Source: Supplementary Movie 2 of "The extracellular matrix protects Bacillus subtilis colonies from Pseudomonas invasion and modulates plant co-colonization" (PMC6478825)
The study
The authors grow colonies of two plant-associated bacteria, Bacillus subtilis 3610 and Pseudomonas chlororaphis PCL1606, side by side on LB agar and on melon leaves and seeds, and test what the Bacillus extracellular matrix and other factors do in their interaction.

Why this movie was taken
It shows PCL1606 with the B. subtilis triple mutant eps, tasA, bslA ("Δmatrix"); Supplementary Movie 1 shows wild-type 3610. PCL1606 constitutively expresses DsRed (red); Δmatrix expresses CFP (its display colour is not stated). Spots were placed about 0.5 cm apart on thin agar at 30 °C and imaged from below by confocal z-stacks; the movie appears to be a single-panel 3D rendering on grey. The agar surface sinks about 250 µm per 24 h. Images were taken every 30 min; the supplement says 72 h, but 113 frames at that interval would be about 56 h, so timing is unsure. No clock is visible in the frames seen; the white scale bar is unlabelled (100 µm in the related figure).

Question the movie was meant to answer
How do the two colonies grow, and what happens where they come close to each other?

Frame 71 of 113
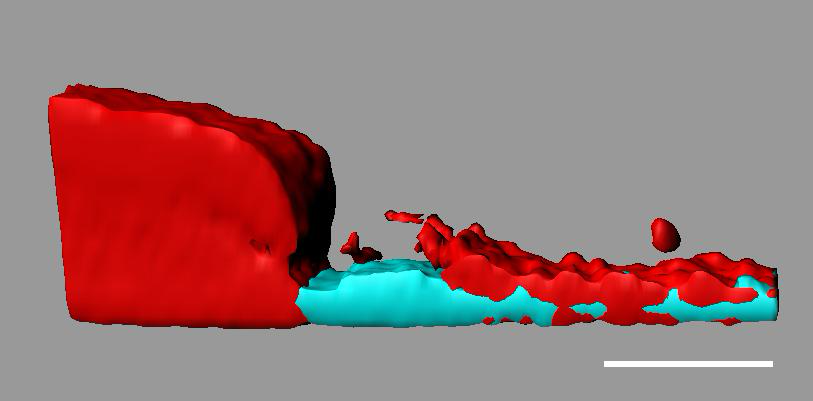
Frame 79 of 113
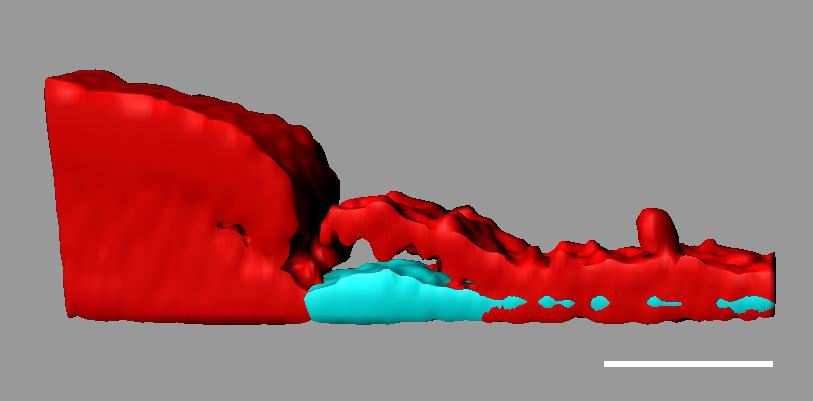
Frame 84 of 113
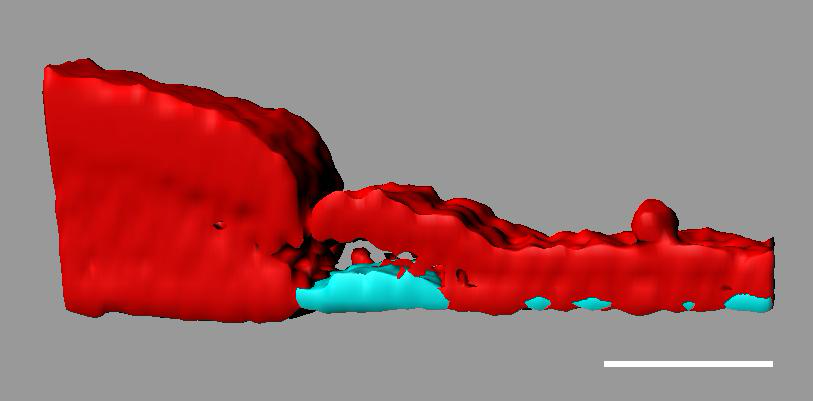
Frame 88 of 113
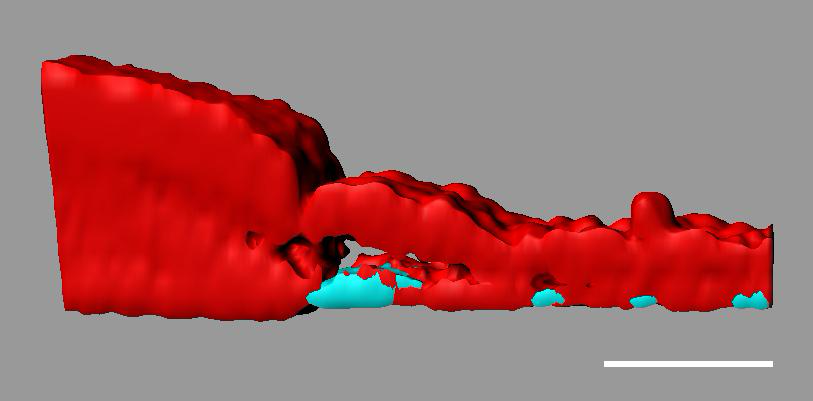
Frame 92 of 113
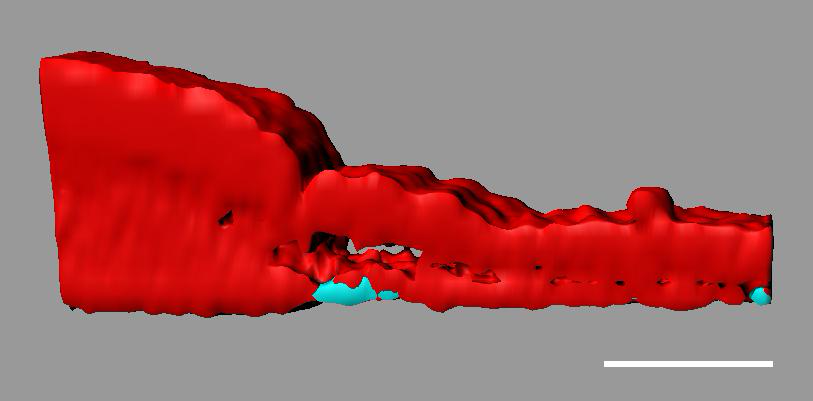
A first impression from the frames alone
A dark stratum at about one-third of colony height runs through both Pseudomonas populations, including ground where Bacillus was never seen. Frames: pits open in the main colony near the old border by frames 71-79, before the cover has joined it. By frame 97 the gaps form one sloping line. By eye they sit at about 0.3-0.4 of local thickness, although that thickness falls from roughly 140 to 60 µm if the bar is 100 µm. In frames 106-113 a notch at the main colony's outer imaged face lies at a similar fraction (about 60 of 168 µm). The part of the line inside the main colony therefore cannot simply be leftover Bacillus. Known: imaging is from below, so attenuation alone should not leave solid signal above a gap. DsRed maturation needs oxygen, which enters mainly from the top, while nutrients come from the agar. Inference: a middle zone poor in both may be dim, lysed or sparsely packed, or the upper and lower layers may be mechanically separating. Earlier notes treated these gaps as liquid or dim cells and did not notice the scaling with thickness.

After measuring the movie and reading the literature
Dim middle layer splits thick Pseudomonas colony
In this one filmed colony, a band of weak red signal forms at mid-height as Pseudomonas thickens, including where no Bacillus was seen on the imaged face; a starved, airless core like that known in E. coli colonies is the likeliest cause, but the cause was not tested.

The cause of this layer is untested: raw stacks, Pseudomonas grown alone, oxygen readings and a viability stain are all missing. What follows concerns one colony pair.

The first reader saw a line of holes running inside the Pseudomonas colony and on through the younger sheet that overgrew Bacillus. The line is real. Pits in the main colony occur in 0 of 11 frames before 71, 1 of 5 in frames 71-75, 16 of 19 in frames 76-94 and 19 of 19 from 95. By about frame 97 they form one sloping line. Across the field, seam height follows local thickness in 19 of 19 late frames (slopes 0.41-0.59; pooled r = 0.91), and does so, more weakly, within the colony and within the cover separately (r = 0.72 and 0.58). It is not a strict third: the fraction falls from 0.40 to 0.28 as the material thins. Nor does it always follow thickening through time: the seam rises in 4 of 6 positions and does not in 2.

The holes are the extreme of something smoother. A shallow groove stands out in the main colony by about frames 56-60 and deepens. The paper's own fluorescence section at 2730 min shows a bright upper band, a dark middle and a dimmer base; at 960 and 1230 min the red wedge is uniform. Rendering therefore did not create the band, although hole outlines probably depend on threshold.

Leftover Bacillus does not readily explain it. On the imaged face cyan never passes left of x = 294, while 70 late pits lie further left. Bacillus behind the face, or non-fluorescent spores, cannot be excluded. In the one other movie, beside wild-type Bacillus, there are no open gaps, only a groove, which climbs to about 0.65 of height; the raw slice there has a dim lower zone. That supports a thickness effect but not a one-third rule.

The likeliest reading, about 65%, is a starved, oxygen-poor core. In E. coli colonies red protein glows only near air and matches measured oxygen (PMC8579308), and an interior death zone lacking GFP appears within 1-2 days (PMC12106844). A base that matured its DsRed early is inference. The chief rival is an old/new layer boundary or cleft, favoured by the partly static height and by a real open space under the cover.

The authors display the layering (Fig. 3b, d) but do not discuss it in the passages read or in the supplementary legends. It is a new example of a known kind; in this movie, red surface volume may miss Pseudomonas at mid-height.

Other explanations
1. Display artefact (surface threshold, local-contrast subtraction): about 5% for the band, since the raw slice shows it. Outlines of individual pits probably are threshold-dependent because they change frame to frame; the authors' threshold could not be varied.
2. Optics as sole cause: about 5%. Imaging from below predicts a dim top, the reverse of a check. Scattering may change contrast.
3. Mechanical separation, cleft or an old-layer/new-layer boundary: about 18%. For: near-static height in 2 of 6 bins; an open space really lay under the cover at frames 74-97. Against: in the main colony it starts as a gradual groove. In the cover alone this is quite plausible.
4. Buried Bacillus or spores: about 7% in the main colony, higher in the cover. For: the paper says Δmatrix starts to grow over the PCL1606 surface. Against: no cyan left of x = 294 on the face; the middle band is dark rather than cyan. Non-fluorescent spores are not excluded; Suppl. Fig. 20 shows spores in the interaction area without depth.

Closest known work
Nearest: PMC12106844 (opened, passages). E. coli colonies on agar develop an interior starvation/death zone between agar and surface by about 38 h; missing GFP inside is read as oxygen depletion. Same: interior dark zone and timescale. Differs: E. coli, single colony, minimal glucose medium, death actually measured.
PMC8579308 (opened, passages): constitutive mRuby2 in 72 h E. coli colonies fluoresces only in the air-facing layer and matches a microsensor oxygen profile. Same: red protein bright near air. Differs: no bright basal band in the passages read.
Left as new: only the example, a dim layer with a brighter base in one P. chlororaphis colony pair, joined to that in the overgrowing sheet.
Search hits only, not opened: PMC6411370, PMC9123002. No paper on such a layer in P. chlororaphis surfaced.

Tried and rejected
Fixed stack height and fixed depth from top. Horizontal position instead of thickness: with both in the fit, the coefficient on x is about 0.006 px per px and on T 0.49. Pure rendering artefact. First shading script locked onto the base edge and was redone; in both versions early windows or colony edges can give false contrasts. First gap detector caught top facets and was replaced. In Movie 1 detections were edge facets, not holes. A purple tint in the lower band of Fig. 3b was not pursued: JPEG colour is unreliable at that size.

